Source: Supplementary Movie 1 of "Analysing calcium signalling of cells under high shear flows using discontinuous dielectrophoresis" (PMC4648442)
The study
The authors use dielectrophoresis (cells pulled by a non-uniform electric field) to hold suspended cells on the floor of a microfluidic channel, then expose them to fluid shear and measure their responses.

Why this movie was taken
It belongs to the trapping tests, which compare ways of holding HEK-293 cells. According to the text it is the continuous-field condition: the field (5 V pk-pk, 10 MHz) stays on throughout and the cells stay in a low-conductivity sucrose/dextrose buffer. Transmitted-light view, single panel, no fluorescent marker. The horizontal black bars are the interdigitated microelectrodes (nominally 40 µm wide with 40 µm gaps); the cells lie around and between them. The printed label gives the flow rate, 10 µl/min in the first frame and 100 µl/min in the last (about 3.5 and 35 dyn/cm2). In the protocol the flow was stepped up every 3 min; no clock is printed and playback speed is not stated. Flow direction is not marked in the frames shown. Scale bar 40 µm.

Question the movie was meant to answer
What happens to the cells at the electrodes as the flow rate is changed while the field is on?

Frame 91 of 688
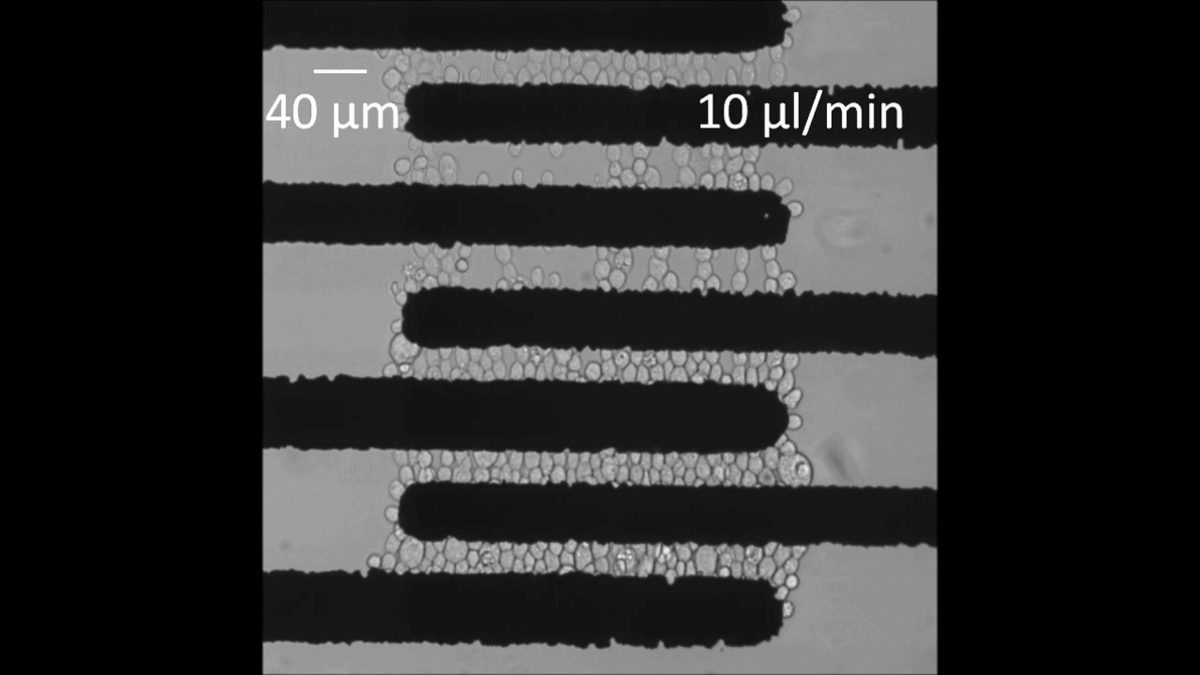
HEK-293 cells, a human kidney-derived line normally grown attached, are here in suspension, so the electric field rather than adhesion probably supplies most of their hold. At 10 MHz the thin plasma membrane is expected to pass the field capacitively, exposing the ion-rich cytoplasm. Because the cytoplasm conducts far better than the sucrose/dextrose buffer, each cell polarises strongly and is pulled toward high field at the electrode edges (positive dielectrophoresis). Rising flow will test that hold against drag, and also the stiffness of the membrane and cortex.

At 10 µl/min, about 3.5 dyn/cm2, the cells are already captured. They occupy the gaps where opposing electrodes overlap and cluster around the electrode tips, while the floor beyond is nearly empty. Some gaps are packed; in sparser ones, cells join into short chains bridging edge to edge, as expected when polarised neighbours attract as dipoles. Many cells are elongated across the gap, along the expected field direction, suggesting electrical stretching, although crowding may shape those in packed rows. Most have smooth, intact outlines; a few are coarsely granular and may be stressed or dying, but without a viability marker this is uncertain. One frame cannot show whether any are slipping.

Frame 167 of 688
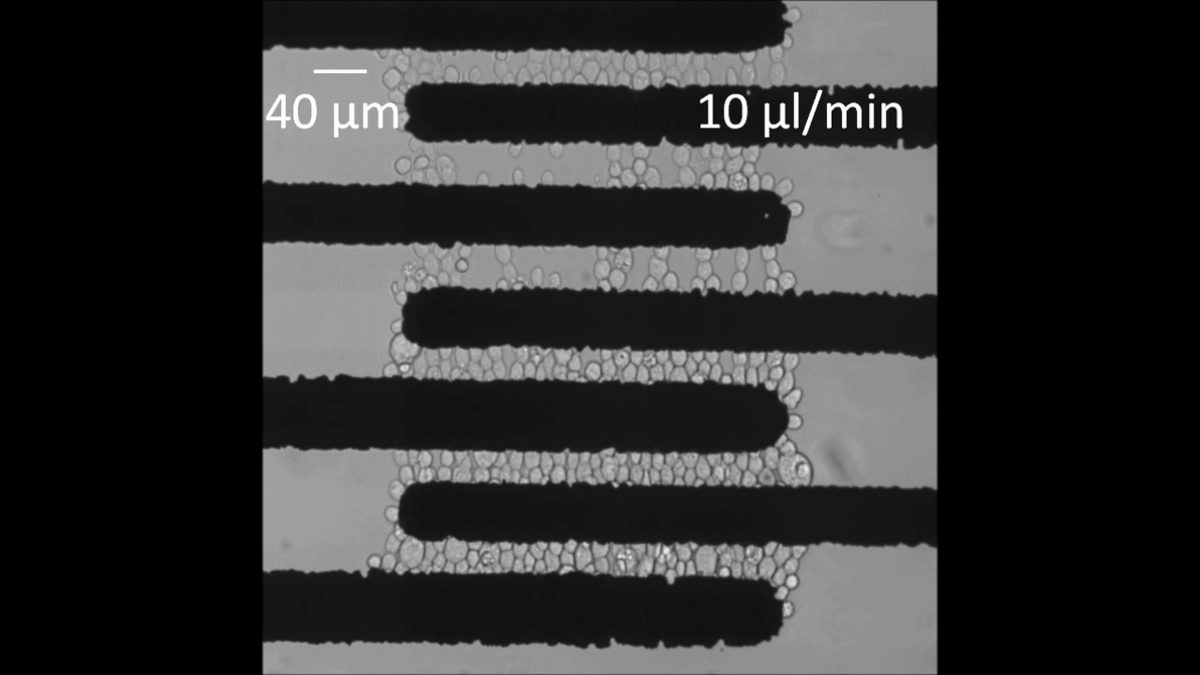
The trap holds against drag at 10 µl/min: the HEK-293 cells keep their places and neighbours, with no loss from the gaps or electrode tips. Even single cells touching only one electrode edge stay put, so packing is not required for retention at this shear, although weak cell-surface adhesion could help the field.

Suspended cells are still being carried past. One streaks from beyond the lowest electrode into the fourth gap at about 57 µm per frame and does not stay. It shows that the flow runs straight across the electrodes, from the lowest toward the uppermost, and that passing over the array is not enough for capture. A cell carried higher above the floor would feel less field and faster flow.

The trapped cells largely keep their elongated shapes, with no obvious swelling or blebbing, as expected if membrane and cortex balance steady electrical and fluid stresses.

The large oval cell near an electrode tip slowly tilts, its free end moving about 2.4 µm toward its neighbours while its base moves less than 1 µm. That lean is along the electrode, across the stream, so attraction to polarised neighbours is a likelier cause than drag.

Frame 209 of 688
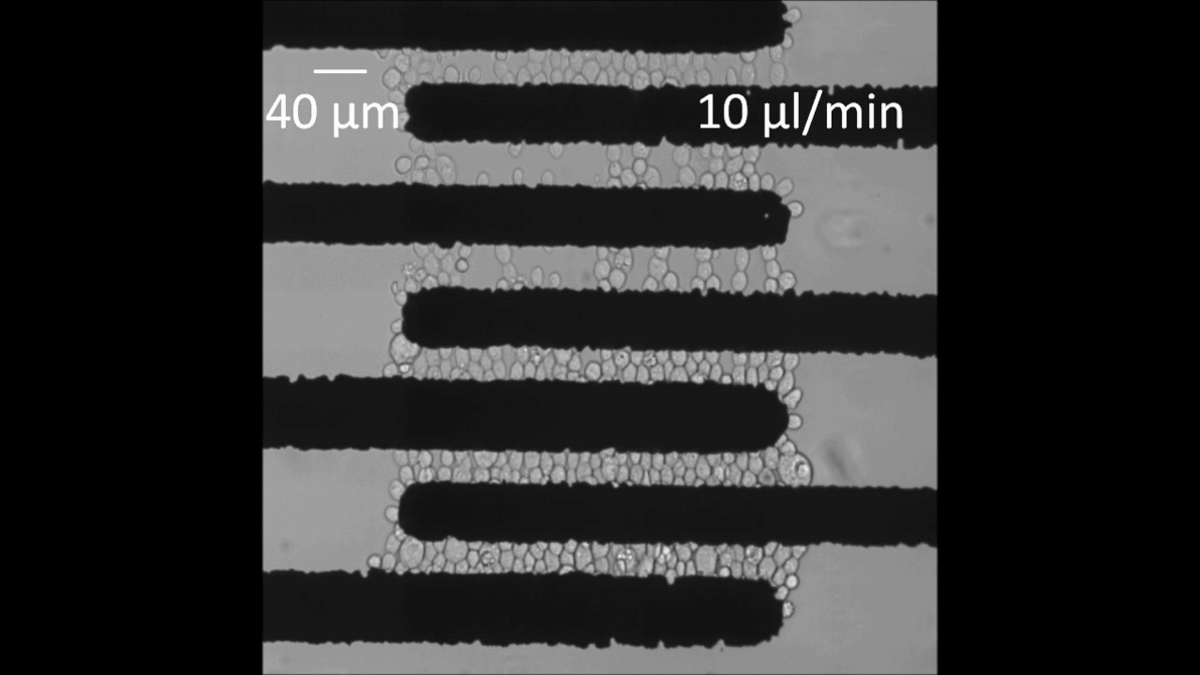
The HEK-293 cells remain in balance with the flow at 10 µl/min. None of the trapped cells leaves the gaps or electrode tips, and neighbours stay together even in the sparse chains.

The population is not sealed off, because suspended cells keep arriving. One is carried over the lowest electrode, slows sharply on reaching the packed lowest gap, lies briefly over the cells there, and then slips out of sight over the next electrode. Its sudden slowing suggests that the field or contact with trapped cells gripped it. Whether it was held on the electrode or carried on cannot be told, since the metal hides anything on top of it.

The oval cell's lean has almost stopped growing. Nearby, the outermost round cell at the same tip creeps about half a micrometre downstream, while lone cells in the uppermost gap do not move measurably. The single-edge cells are therefore anchored firmly, and only the loosely packed tip cells yield a little.

Outlines stay smooth, with no clear progressive stretching. Whether the cells are signalling or stressed internally cannot be seen without a marker.

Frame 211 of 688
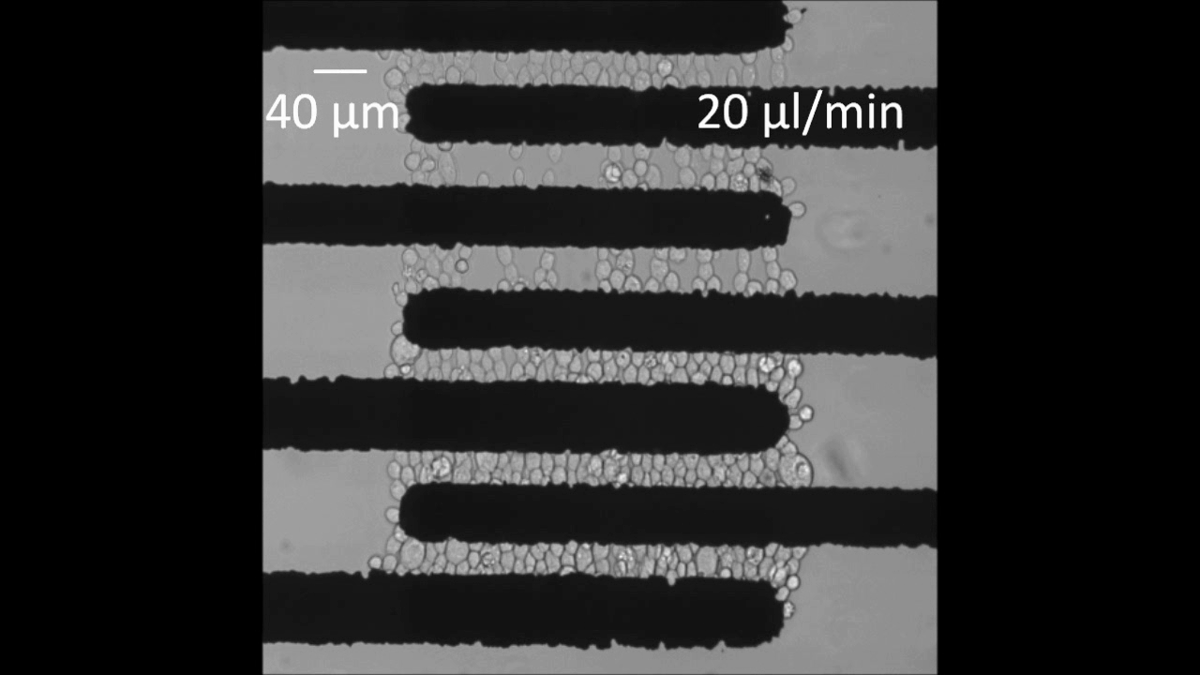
Doubling the flow to 20 µl/min (about 7 dyn/cm2) has not broken the hold. The trap has instead gained HEK-293 cells, so dielectrophoresis still captures cells carried in by the stream. In the sparse third gap, two lone cells now sit together beneath a newcomer, making a cluster that spans the gap, and other arrivals join existing chains, as dipole attraction between polarised neighbours would favour.

Several bright, rounder cells now overlap occupied sites, probably captured above the first layer. Their brightness may reflect focus rather than a physiological change. A dark clump near one electrode tip is probably debris or aggregated dead cells.

The original cells keep their places without clear blebbing. So many changes across two frames mean a cut in the recording, so capture speed cannot be judged, and some of these cells may have arrived before the flow was raised.

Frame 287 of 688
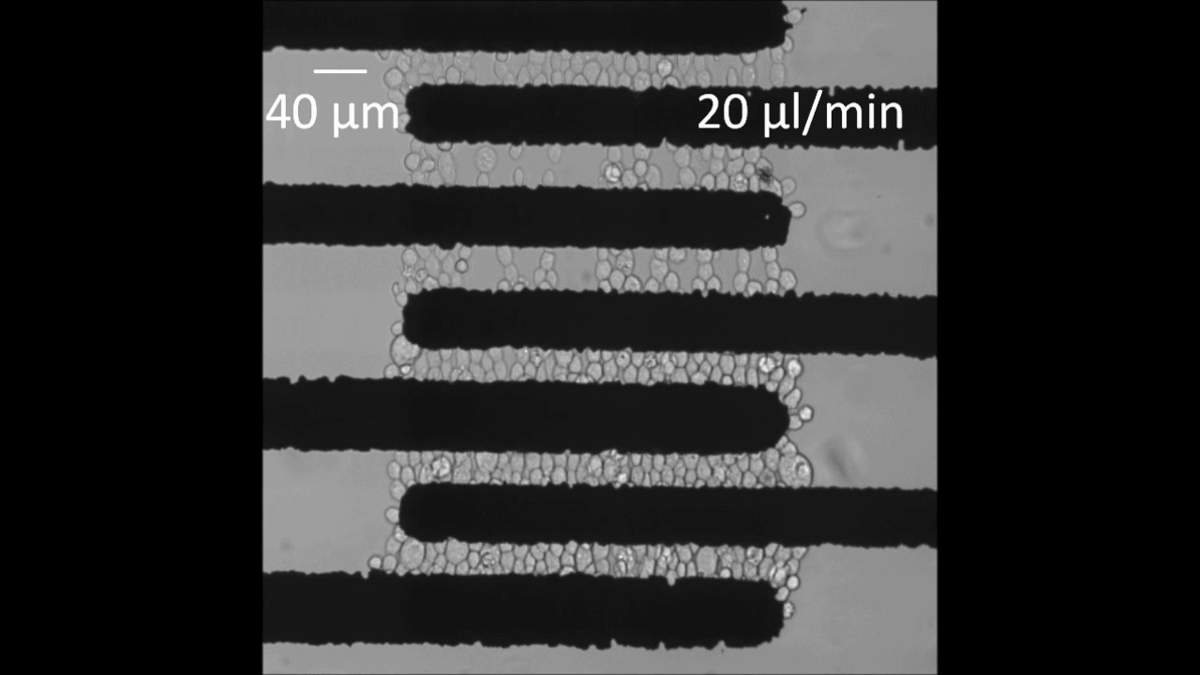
The trap captures a HEK-293 cell in plain view at 20 µl/min. The cell rides in from beyond the lowest electrode at about 113 µm per frame, twice the speed of the cell tracked at 10 µl/min, then stops within a few frames in the second gap and stays, with no visible drift. It halts against a lone cell on the lower, upstream electrode edge, as expected if polarised cells attract end to end and build a bridge, although a single arrival could land there by chance. So the field can arrest a cell moving with the stream, not only keep cells already settled. Another passing cell, seen soon after in the first gap, is not retained, so capture depends on more than being swept past.

The newcomer stays round and coarsely granular while its neighbours are elongated. It may be stiffer, sit higher above the floor or experience a weaker field mid-gap; its granularity could also mean stress. Its retention suggests it still polarises well, which would fit an intact membrane and conductive cytoplasm but does not prove viability.

The other cells keep their positions and shapes, and none is lost, so doubling the shear has not visibly weakened their hold.

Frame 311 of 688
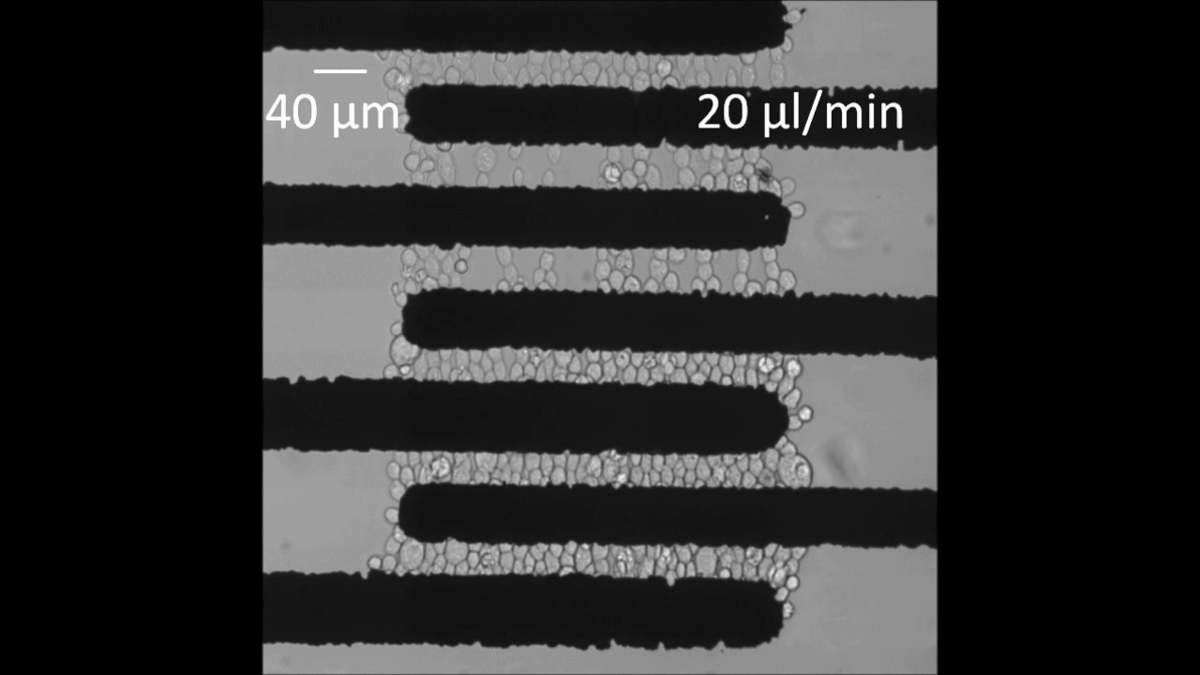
The hold at 20 µl/min stays stable for nearly the whole interval. The HEK-293 cells keep their places, and the sparse chains in the second and third gaps neither break nor slide. The round granular newcomer also stays where it settled, so its capture was not a brief stop, although that still says nothing certain about its viability.

Near the end, another suspended cell tests the trap. It enters over the lowest electrode at about 110 µm per frame, crosses the array outside most of the packed rows, and slows many-fold when it reaches the left-hand tip of the second electrode, where it works its way around the tip and comes to lie, bright and blurred, among the cells already held there. The slowing fits a pull from the strong field gradient at the tip and from polarised cells on it, or simple contact with them. It has been there too briefly to count as retained.

No trapped cell detaches, blebs or stretches further, and the cluster at the lowest electrode's tip is unchanged, so shear near 7 dyn/cm2 produces no visible failure of the hold or cell surface.

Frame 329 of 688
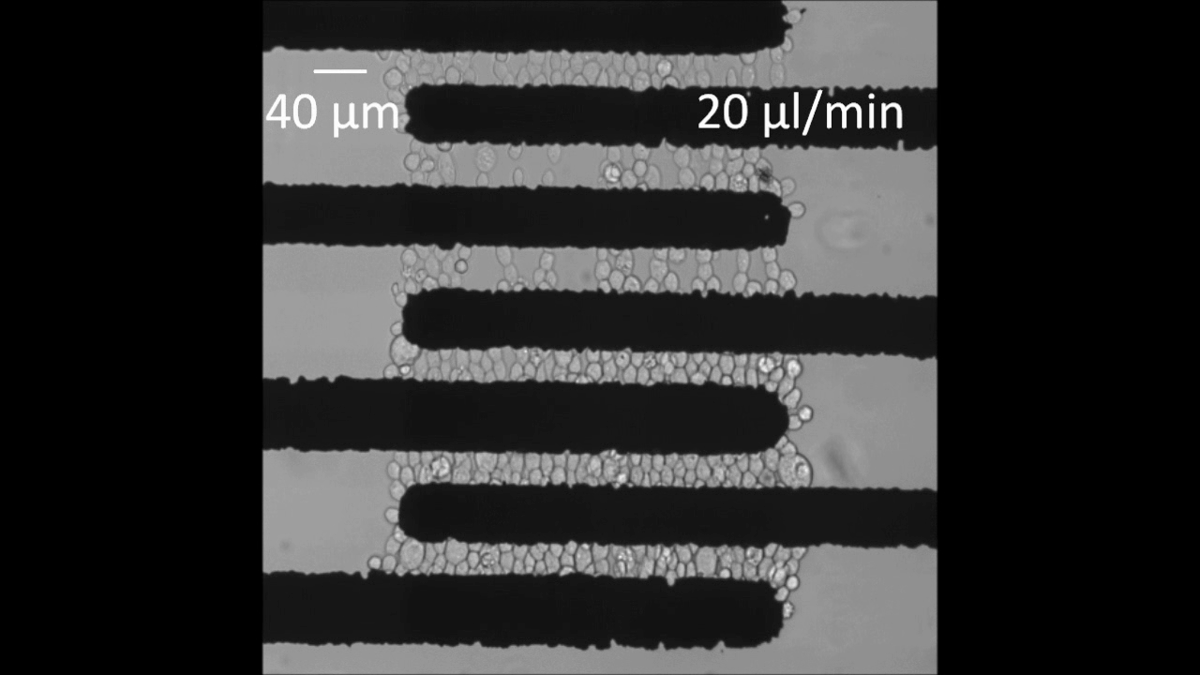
The hold remains steady at 20 µl/min, but slowing a passing HEK-293 cell does not guarantee its capture. The bright cell that had slowed at the left-hand tip of the second electrode is gone within two frames, while the cells beneath it stay in place. It should not be counted as a gain. It was probably gripped only loosely, lying on top of other cells where the field is weaker and the flow faster, and was then swept downstream, although an end position hidden over the next electrode cannot be excluded. This is a capture that failed at a site already occupied, in contrast to the granular cell that stopped in the open second gap.

The established cells, including single cells on one edge and the round granular newcomer, neither slide nor detach. Small differences in internal texture are too slight to read as a cellular response, and no outline shows clear blebbing or further stretching.

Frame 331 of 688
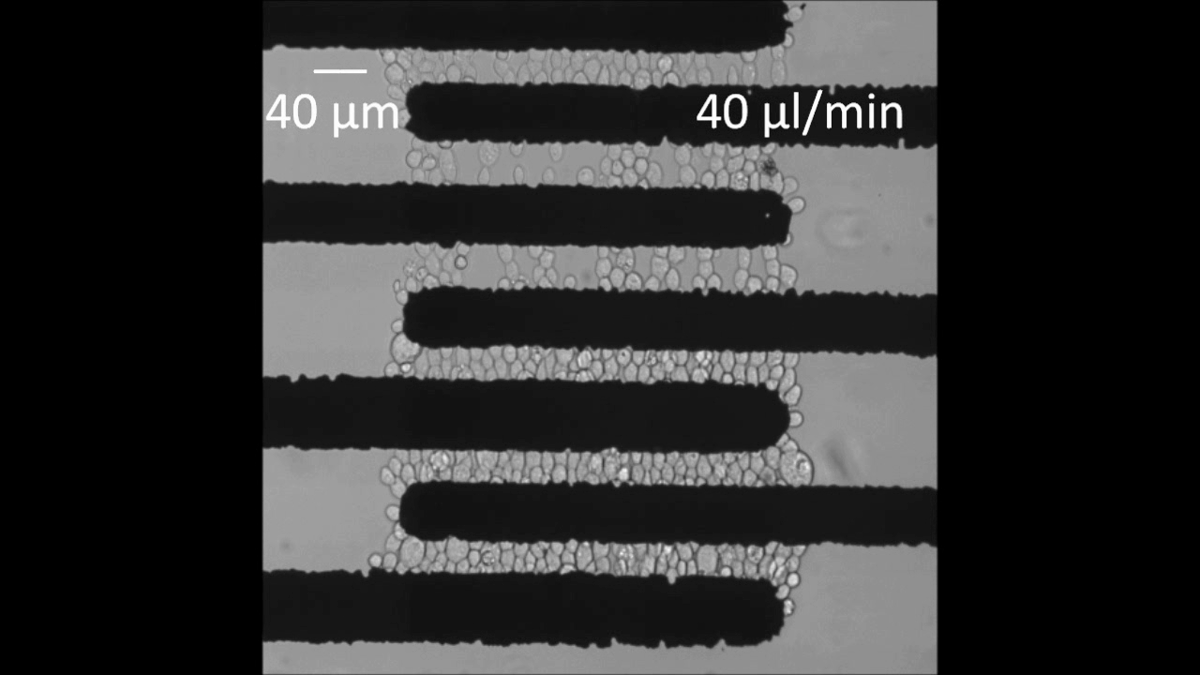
Doubling the flow again, to 40 µl/min (about 14 dyn/cm2), leaves most of the HEK-293 cells trapped, and more have been captured. New cells sit on the lower electrode edges in the second and third gaps, at the left-hand tips in the first and fifth gaps, and beside existing chains, so dielectrophoresis still outcompetes drag for cells passing close to the floor.

The population has also shifted downstream, toward each gap's upper electrode edge. The round granular cell in the second gap now lies closer to that edge, the dark clump has moved about 5 µm the same way, and the small round cell in the third gap about 2 µm. Drag is therefore displacing the loosely seated cells without freeing them. In the second gap, the bright overlapping cell has given way to cells lying side by side, suggesting that it settled into the layer.

Exposed cells are less secure: bright, rounder cells near the right-hand end of the fourth gap, on the tip below it and at the left-hand end of the third gap are gone from those sites, through either washout or relocation.

No clear blebbing or rupture appears. The abrupt changes mark another cut, so their order and speed are unknown.

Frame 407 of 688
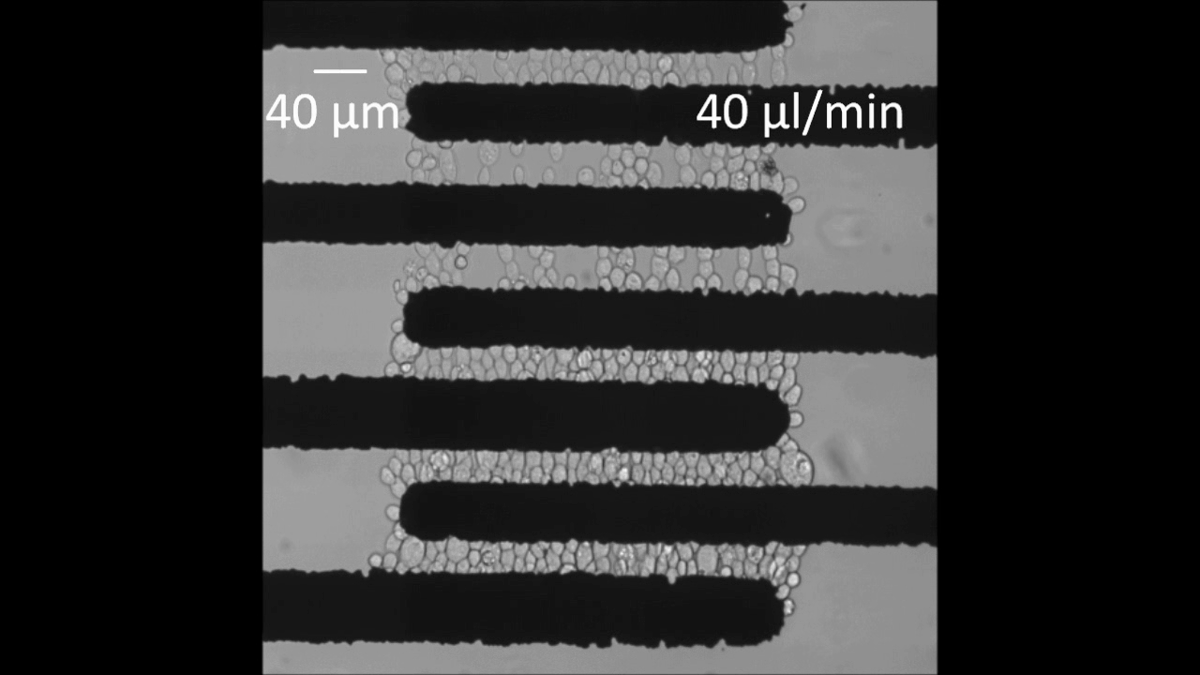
The HEK-293 cells hold against about 14 dyn/cm2 with no visible loss or sliding, so the field, perhaps helped by some adhesion, still balances the drag. Even exposed cells stay: single cells touching one electrode edge in the second gap, and a small round cell in the third gap near the upper edge, keep their sites. The losses seen at the step to 40 µl/min therefore have not become steady erosion. They may have involved only the most weakly held cells, such as those sitting above the first layer.

No new cell visibly joins either. Fewer cells may be arriving, or faster flow may leave them less time to be pulled down; the frames cannot separate these.

Outlines remain smooth, without clear blebbing or progressive stretching. Tiny differences in the tilt of a few cells are too small to count as yielding, and any internal response to shear would be invisible here.

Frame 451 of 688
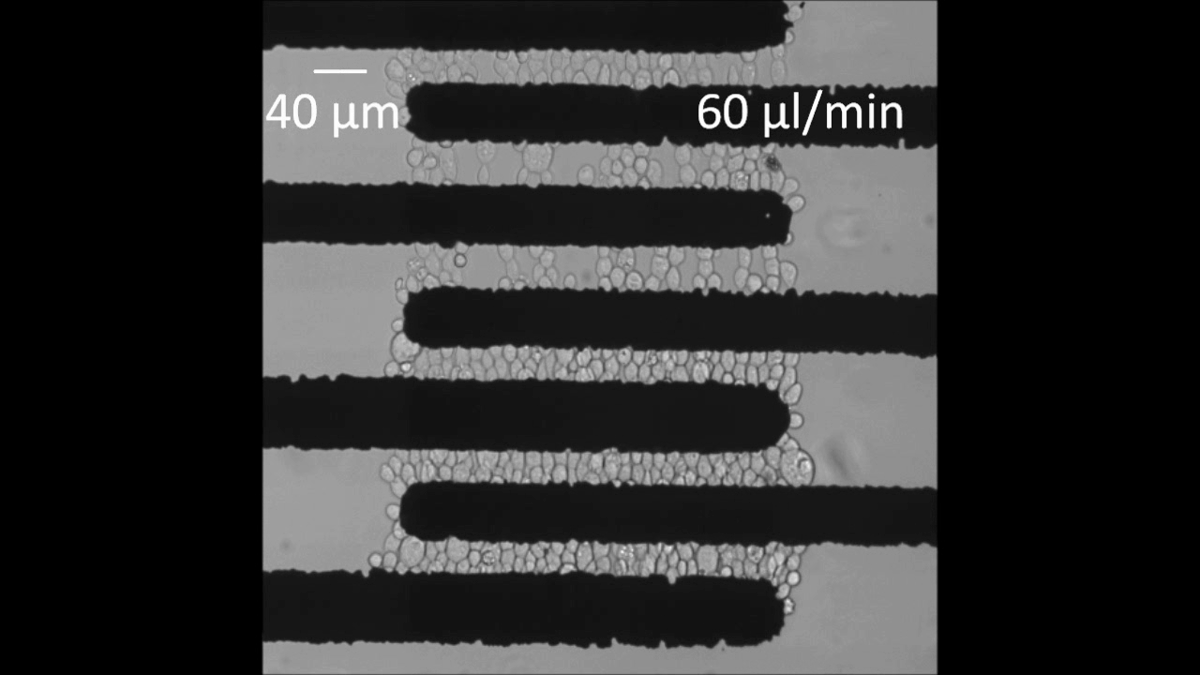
Most HEK-293 cells remain trapped through the rest of the 40 µl/min period, and again after the step to 60 µl/min (about 21 dyn/cm2), so the field still outcompetes drag for most of them, and can still add cells.

In the sparse second gap, a large rounded cell, some 22 µm or more across, now spans much of the gap between lone edge cells. Both lower-edge cells beneath it are still there and lean toward it, while those on the upper edge are partly hidden beside it, pressed against the metal. It is therefore probably a newly captured cell, held on several polarised neighbours, rather than those cells gathered together. In the third gap, an upper-edge cell and a tapering lower-edge cell that had nearly touched now meet end to end, completing a bridge.

Movement is again downstream: the dark clump has shifted about 4 µm toward the upper electrode edge, and a bright cell in the first gap now meets that edge and looks dimmer, suggesting it settled into the layer. A bright cell at the left-hand tip of the first gap is gone, and bright, granular cells overlying the packed fifth gap have settled or washed out. Another cut hides the order of events. No clear rupture or blebbing appears.

